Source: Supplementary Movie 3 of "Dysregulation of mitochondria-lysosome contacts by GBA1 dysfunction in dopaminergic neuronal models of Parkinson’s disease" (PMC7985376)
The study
The authors film mitochondria and lysosomes in living human midbrain dopaminergic neurons grown from induced pluripotent stem cells, from healthy controls and from Parkinson's disease patients with GBA1 mutations, and examine how the two organelles interact.

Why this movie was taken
It is one of three movies for the basic description in healthy (wild-type) neurons; no drug treatment is stated. Mitochondria are red (Mito-RFP) and lysosomes are green (Lyso-GFP). It is a single-panel confocal time-lapse of a small cropped region on a black background. The authors' arrow points to the site to follow. Frames are 2 s apart; the printed clock (read as min:s) runs from 00:00 to 00:44. Playback is 5 frames/s (10x speed). Scale bar 500 nm. The supplement does not link this movie to a specific figure panel, and the part of the neuron shown is not stated.

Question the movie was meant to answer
How do a lysosome and the mitochondria near it behave relative to each other over time in a living human neuron?

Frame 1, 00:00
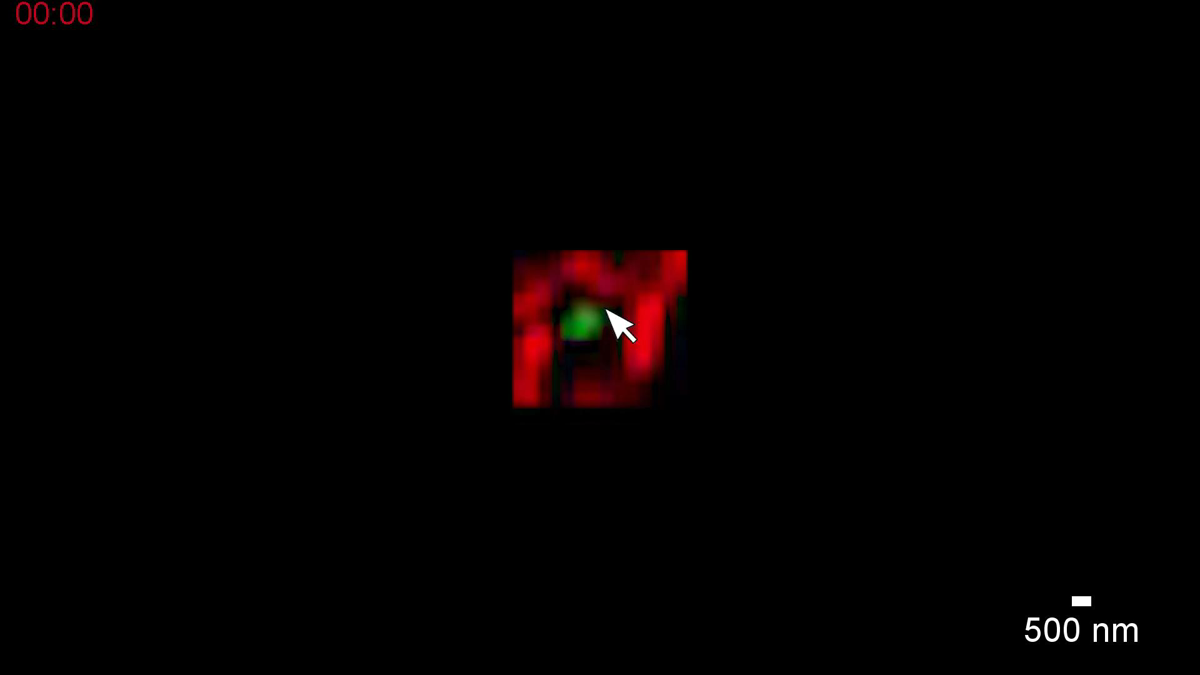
A dopaminergic neuron relies on its mitochondria for ATP and calcium buffering, and on its lysosomes to degrade worn proteins, lipids and organelles. In other cells the two organelles also meet directly: their membranes come within roughly 10 nm without fusing, held by tethers that depend on lysosomal Rab7 in its GTP-bound form. Untethering follows when the mitochondrial protein Fis1 recruits TBC1D15, which drives Rab7 to hydrolyse its GTP. Such contacts can mark mitochondrial fission sites and pass metabolites, and they differ from mitophagy, in which the lysosome digests the mitochondrion. GBA1 encodes the lysosomal enzyme glucocerebrosidase, so this healthy neuron provides the baseline for asking whether contacts form, persist and release normally.

At the start, a single Lyso-GFP lysosome, about 1 µm across, sits in a pocket among several Mito-RFP mitochondria. An elongated mitochondrion lies beside it across a dark gap of roughly half a micrometre, so those two are apart. Weaker mitochondrial signal comes close to the lysosome's upper edge, near the arrow, where a contact is possible. Light microscopy cannot resolve a tethering gap, and one frame cannot separate a stable contact from chance crowding; staying or moving together over the coming seconds would be better evidence.

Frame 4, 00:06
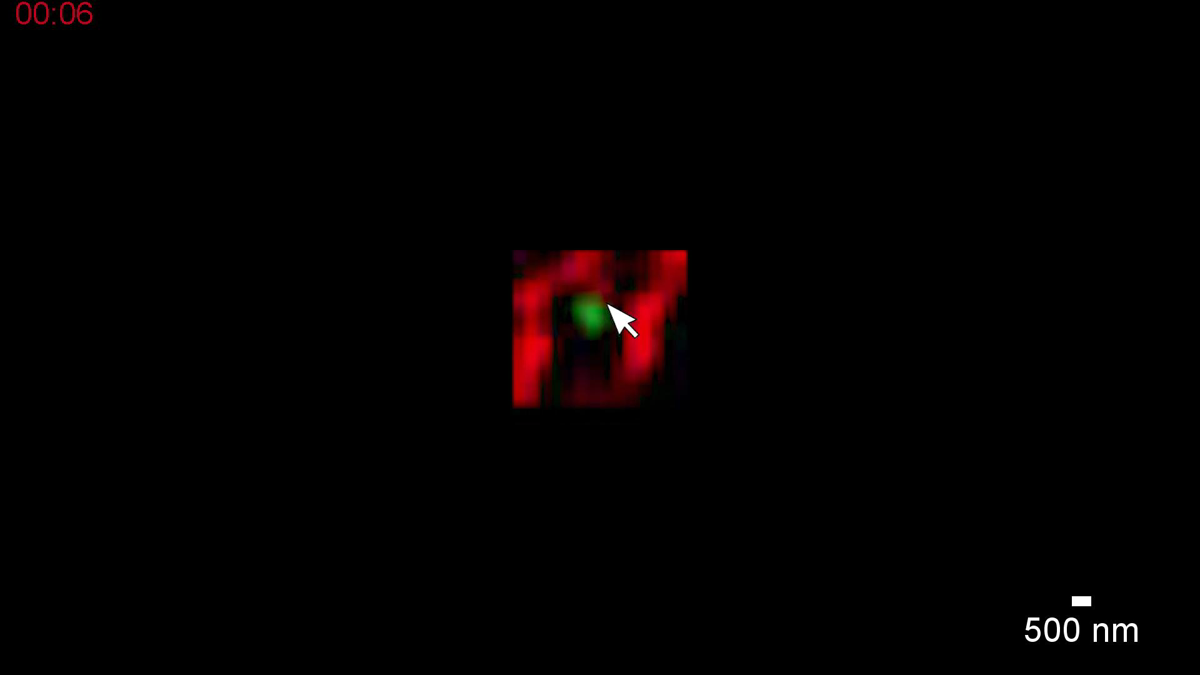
The lysosome is making a short, slow move toward the mitochondria above it. Its centre shifts by about 0.3 µm by 00:04 and then gets no closer, and its upper edge now abuts the Mito-RFP signal there with no resolvable gap. The 00:02 image repeats the first, so the step took between 2 and 4 s, or roughly 80–160 nm/s. That is well below the 0.5–1 µm/s typical of a lysosome running on kinesin or dynein along microtubules. More likely it is jostled in crowded cytoplasm, pulled briefly by opposing motors, or already restrained by its neighbours; the movie cannot separate these.

The upper mitochondria stay near their starting place, so the lysosome does the approaching. This strengthens the case for a contact at the arrow, but a few seconds of apposition is not yet proof of Rab7-dependent tethering. The elongated mitochondrion beside it remains separated by a narrow dark gap. The Lyso-GFP body stays discrete and is not filled with Mito-RFP, so nothing here suggests that a mitochondrion is being engulfed.

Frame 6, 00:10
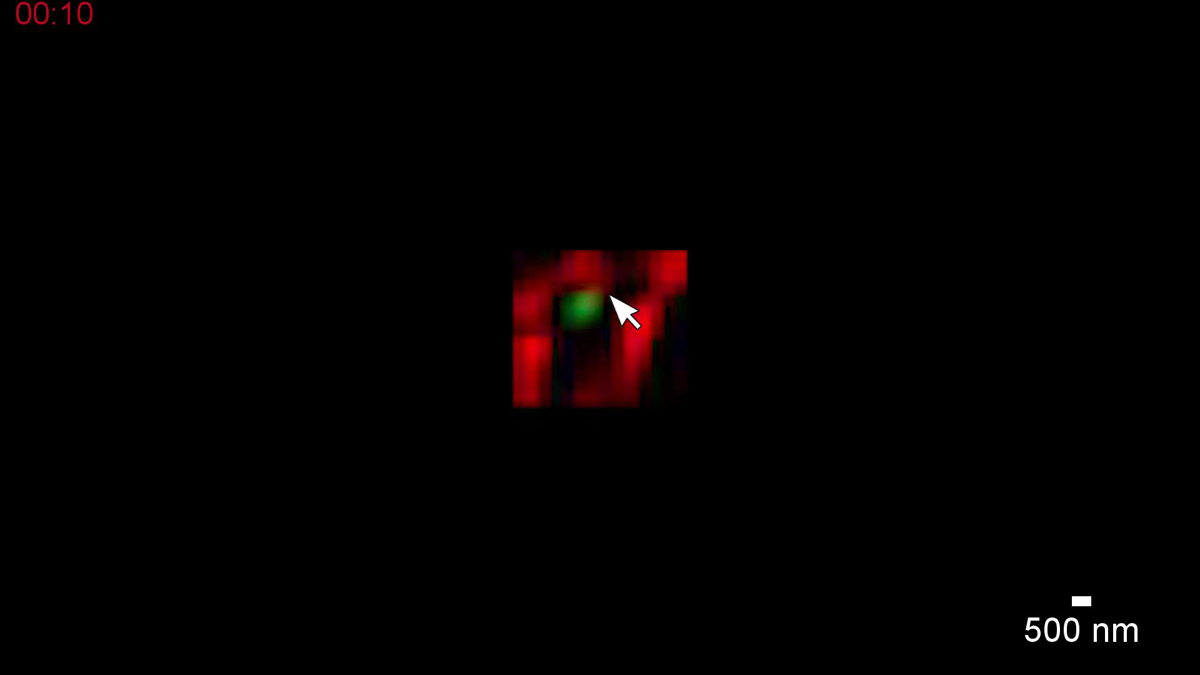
The lysosome keeps contact with the upper mitochondria while sliding along them, rather than bouncing off. Its centre drifts about 0.3 µm further over these 4 s, up and sideways, away from the elongated mitochondrion by the arrow and toward the mitochondria on its other side. The upper edge nearest the arrow now carries clearly mixed Lyso-GFP and Mito-RFP signal, so the apposition seen at 00:06 has lasted and become closer. A few seconds of adhesion during movement fits a tether that lets the lysosome pivot or slide, but crowding in a narrow pocket could look the same, and overlap at this resolution may also come from one organelle lying above the other.

The lysosome's long axis swings toward the overlap while its length stays near 1.2 µm, so it has turned, not stretched, and there is no sign of tension at the contact. Its main body remains free of Mito-RFP, which still argues against engulfment. The mitochondrion on the side it approaches dims slightly in its upper part, but a focus change could explain that, so it is not evidence of fission.

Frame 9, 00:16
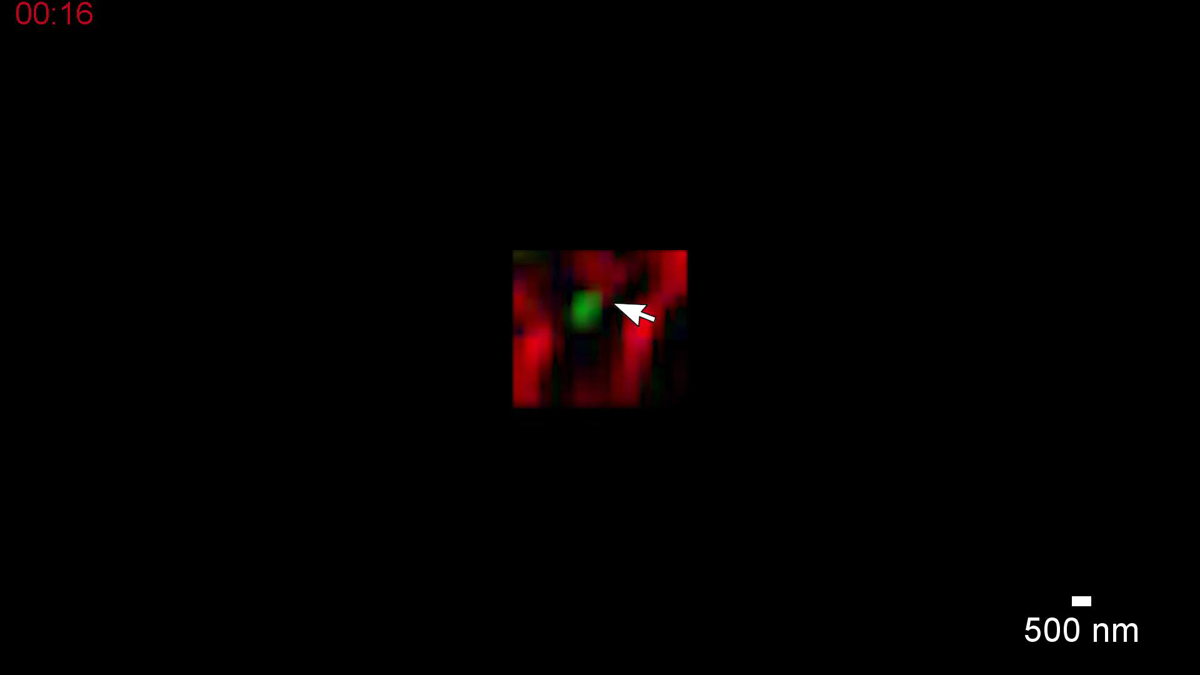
The lysosome has almost stopped, and its close contact with the upper mitochondria holds while the mitochondrial strand beyond it breaks or leaves view. The lysosome's centre moves less than 0.1 µm in 6 s. Mixed Lyso-GFP and Mito-RFP signal stays strong at its upper corner through 00:14, then weakens by about a third at 00:16, although the two organelles still abut there. Apposition has therefore lasted about 10 s. Work in other cells counts organelles within 0.1 µm for more than 10 s as in contact (PMC9437119); this movie cannot resolve that distance, but a brief collision is now less likely. Confinement in the pocket could still explain it.

The weaker overlap may be an early step of release, but a small tilt or focus shift would look the same, and Rab7 is not imaged.

The upper mitochondria were joined to those opposite the arrow by a weaker Mito-RFP strand. Between 00:10 and 00:12 that strand abruptly fades almost to background and stays dark to 00:16, far faster than general bleaching. This could be fission, retraction of a thin tubule, or a strand slipping out of focus. The lysosome's contact corner faces the arrow side, so the break is not at the visible contact. The lysosome stays intact and unmixed, with no sign of engulfment.

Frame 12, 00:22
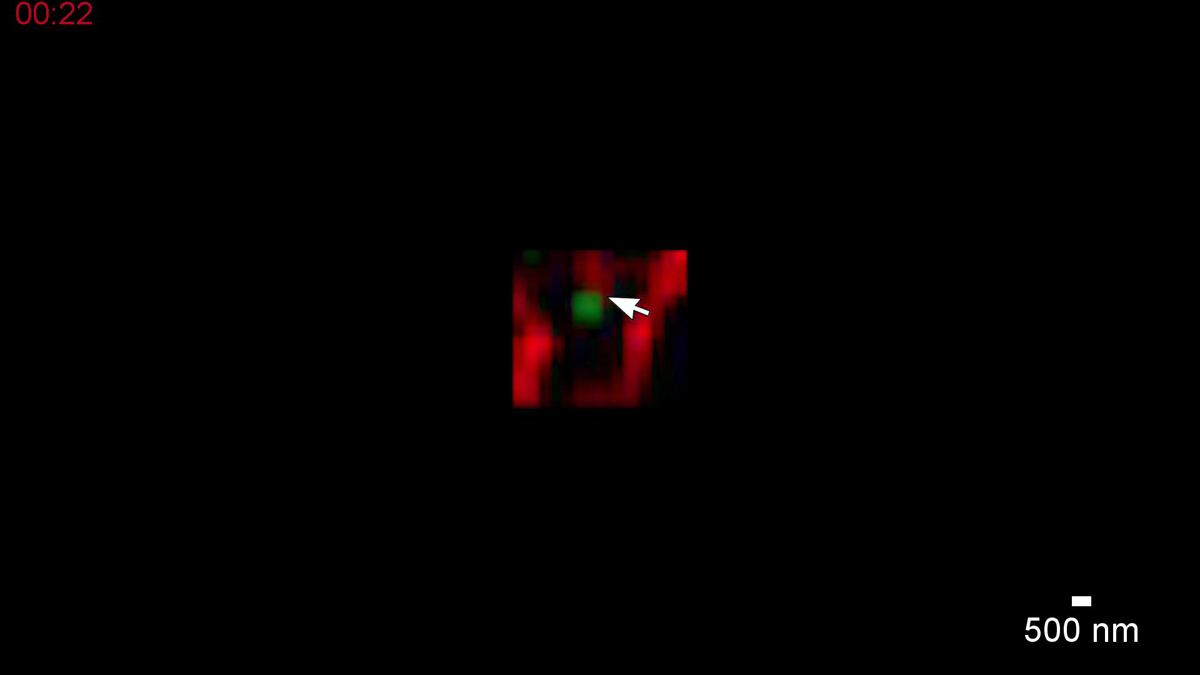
The lysosome stays at the upper mitochondria instead of leaving, so the contact has now lasted about 16 s. Its centre moves only about 0.1 µm in 6 s, while its outline changes: it stretches obliquely toward the arrow to about 1.2 µm at 00:18, then is compact again by 00:20. Mixed Lyso-GFP and Mito-RFP signal at the upper corner is still weak at 00:18, strengthens at 00:20, then weakens again by 00:22 with the edges still abutting. The weaker overlap at 00:16 was therefore probably not early release, but part of this fluctuation.

An organelle that shifts and reshapes yet keeps its place fits a flexible tether, perhaps with motors or the cytoskeleton tugging briefly on the lysosome. Rotation, focus changes and confinement in the pocket remain possible. The elongated mitochondrion beside it is still separated by a dark gap. The break between the upper and opposite mitochondria has stayed dark for about 10 s, which makes a momentary focus flicker less likely, but fission, retraction and a strand now lying outside the focal plane cannot be told apart. No mitochondrion is engulfed.

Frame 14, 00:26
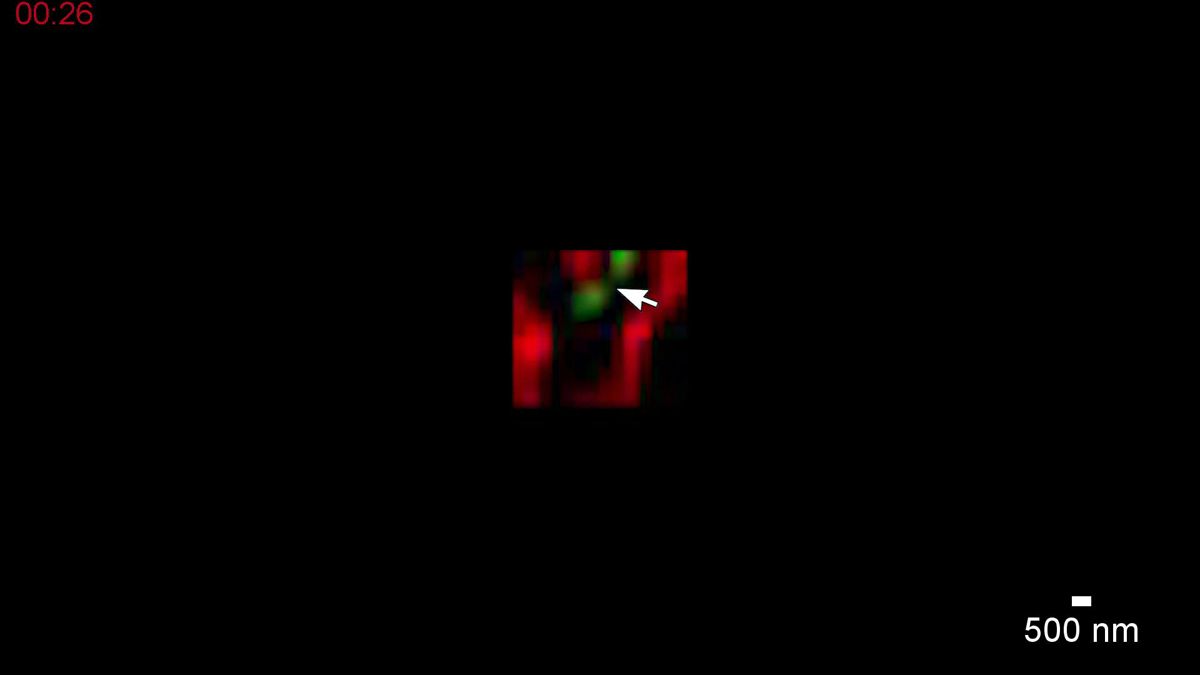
The first lysosome presses closer to the upper mitochondria, in a contact that has now lasted about 20 s, while a second lysosome arrives beside them. Between 00:22 and 00:24 the first moves about 0.2 µm toward them and stretches toward the arrow, and mixed Lyso-GFP and Mito-RFP signal at its upper edge becomes the most extensive so far. It then holds that place at 00:26 with the overlap only slightly weaker. Renewed approach after a looser phase supports a flexible, lasting attachment, though confinement still fits, and overlap may include one organelle lying above the other.

The second Lyso-GFP body, absent at 00:22, sits in the space between the upper mitochondria and the mitochondrion on the arrow's side, cut by the edge of the imaged field. It may simply have moved in from outside the field on motors and paused, or risen into focus. It is unlikely to have budded from the first lysosome, which has not visibly shrunk. Faint Lyso-GFP signal between them, strongest at 00:26, could be a brief lysosome–lysosome contact, a thin tubule or blur. In HeLa cells such lysosome pairs usually separate again without fusing (PMC9437119). Neither body shows fusion or engulfs a mitochondrion.

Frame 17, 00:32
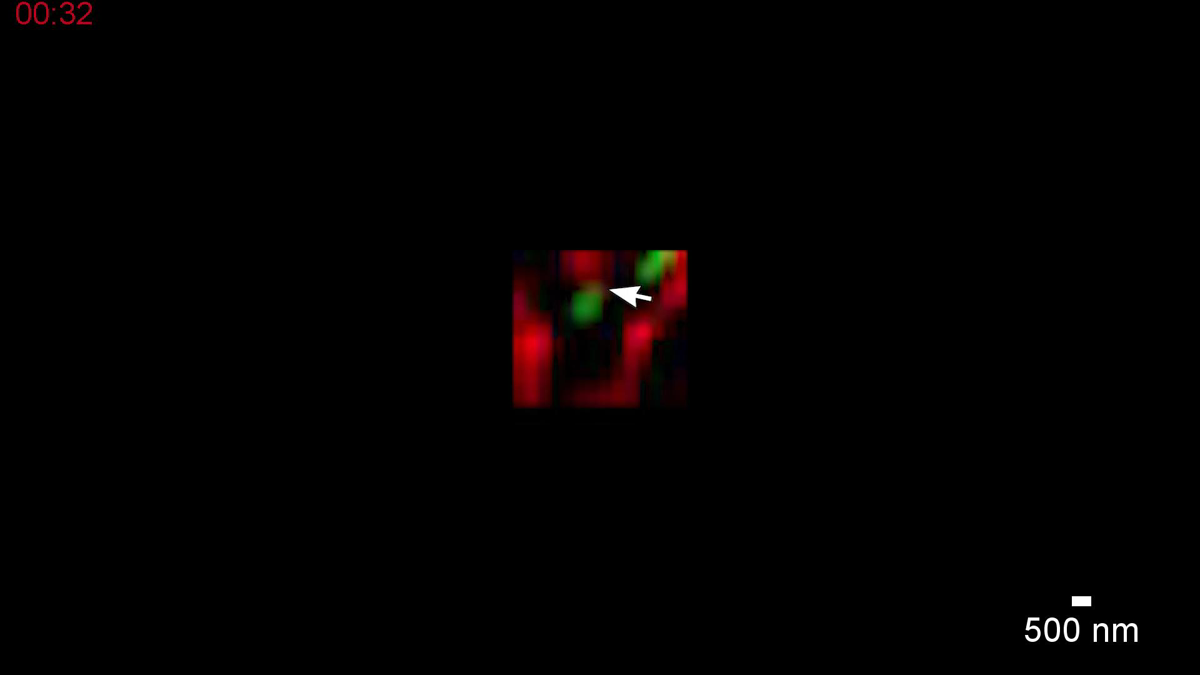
The first lysosome loosens from the upper mitochondria and then re-engages, so its association has now lasted about 26 s, while its lysosomal neighbour changes place. At 00:28 its body flattens and drops back about 0.2 µm, and its mixed Lyso-GFP and Mito-RFP signal falls to the lowest level so far, with the edges barely apart. By 00:30–00:32 it is compact again and a small bridge of mixed signal once more joins its upper corner to the mitochondria at the arrow. Loosening and re-engaging at the same corner favours a flexible, localized attachment over simple crowding, though it does not identify Rab7 or exclude overlap in depth.

The second Lyso-GFP body stays put through 00:28, dims at 00:30, and by 00:32 a brighter, longer one lies about 0.8 µm away, overlapping the mitochondrion on the arrow's side. If it is the same lysosome, about 0.4 µm/s suggests a motor-driven run; the dimming also allows one to leave focus and another to enter, and both are cut by the edge of the field. The faint link between the lysosomes is gone, so it was transient or blur. No further mitochondrial break appears, and none is engulfed.

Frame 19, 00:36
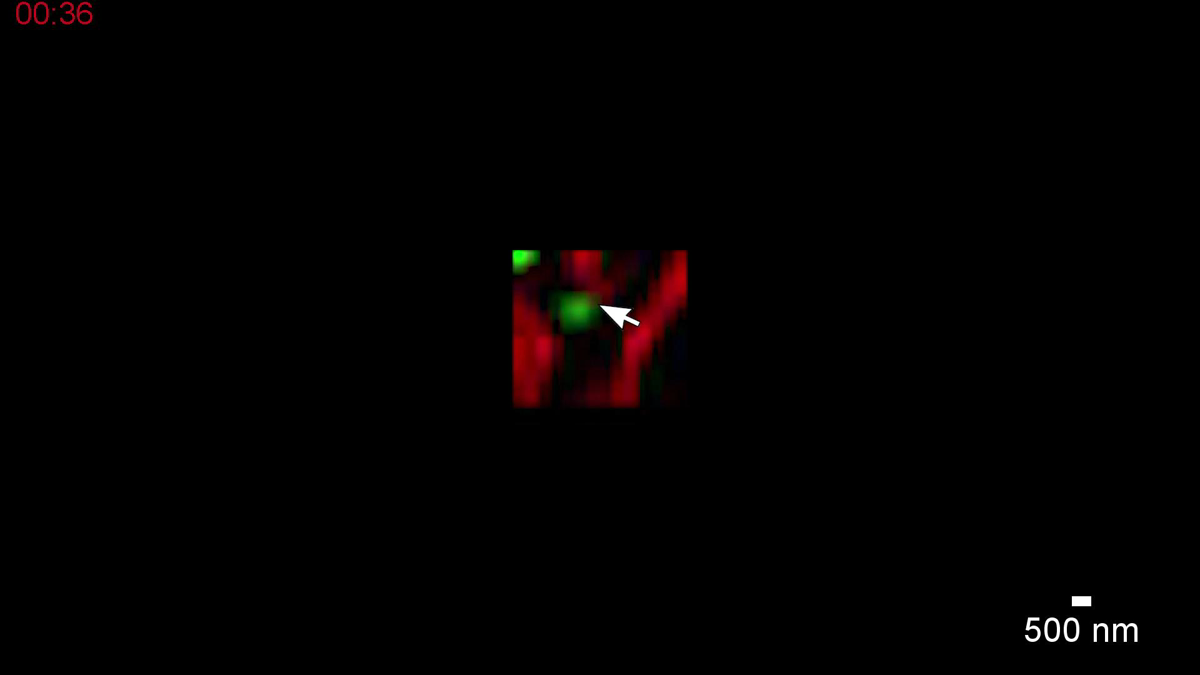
The first lysosome now begins to pull away from the upper mitochondria, with its contact reduced to one corner. It widens sideways at 00:34, and by 00:36 its centre has shifted about 0.3 µm down and toward the mitochondria opposite the arrow. Faint Mito-RFP signal still reaches its upper corner at the arrow, so the association has lasted about 30 s, but most of that edge now faces a darker space. This could be early untethering, or another fluctuation like that at 00:28.

Its neighbour behaves differently: the bright Lyso-GFP body moves about 1 µm in 2 s, overlaps the elongated mitochondrion on the arrow's side at 00:34, and is gone by 00:36. That speed, about 0.5 µm/s, strengthens the case for a motor-driven run and a brief pass. The mitochondrion remains continuous there, with no fission. Another lysosome appears beyond the upper end of the opposite mitochondria, at the edge of the imaged field; being the same one would require nearly 2 µm/s, so it is probably a different organelle.

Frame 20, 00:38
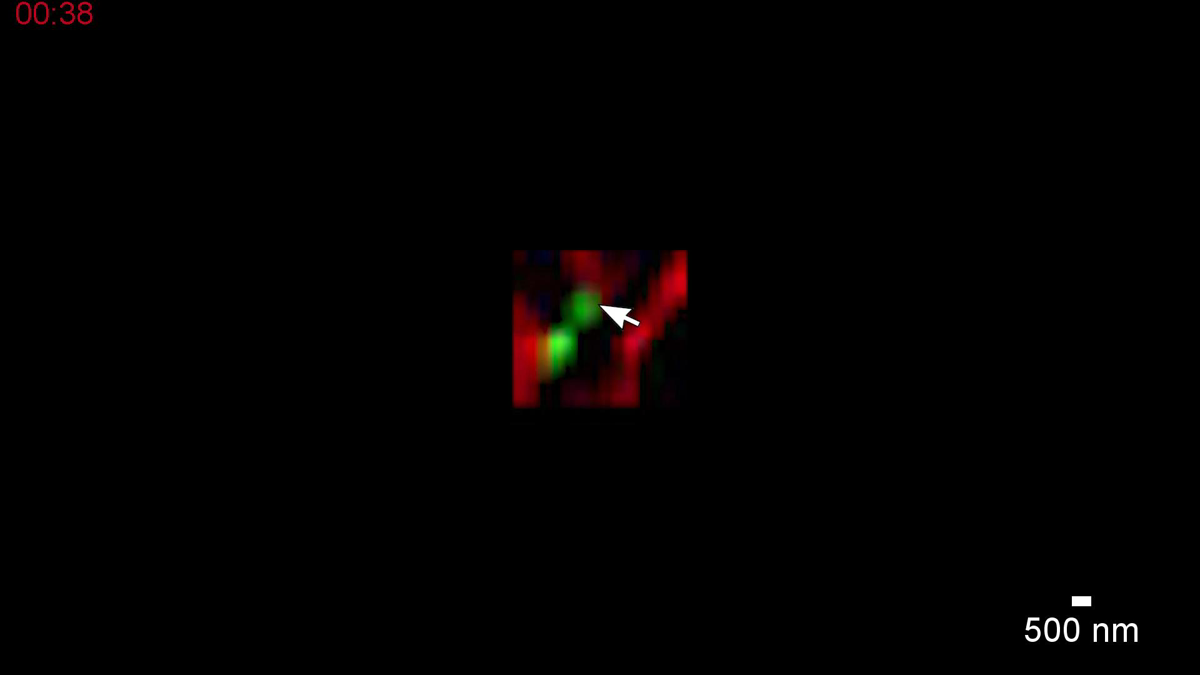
The first lysosome recovers its place against the upper mitochondria instead of leaving. It rounds up and shifts about 0.2 µm back up and toward the arrow, and its upper edge again overlaps Mito-RFP signal there. The retreat at 00:36 was therefore probably another fluctuation, not the start of untethering, and apposition now spans about 32 s. Such a return fits an elastic attachment, though confinement or a focus shift could also bring it back.

A brighter lysosome now lies between the first one and the mitochondria opposite the arrow, with mixed Lyso-GFP and Mito-RFP signal along the mitochondrial side. If it is the one last seen beyond those mitochondria, it covered roughly 2.5 µm in 2 s, a fast but possible motor-driven run; entry from another depth is equally plausible. It abuts the first lysosome, but two bodies of different brightness remain distinct, so nothing shows fusion or content mixing. One frame cannot tell whether its mitochondrial overlap is a contact or a passing encounter.

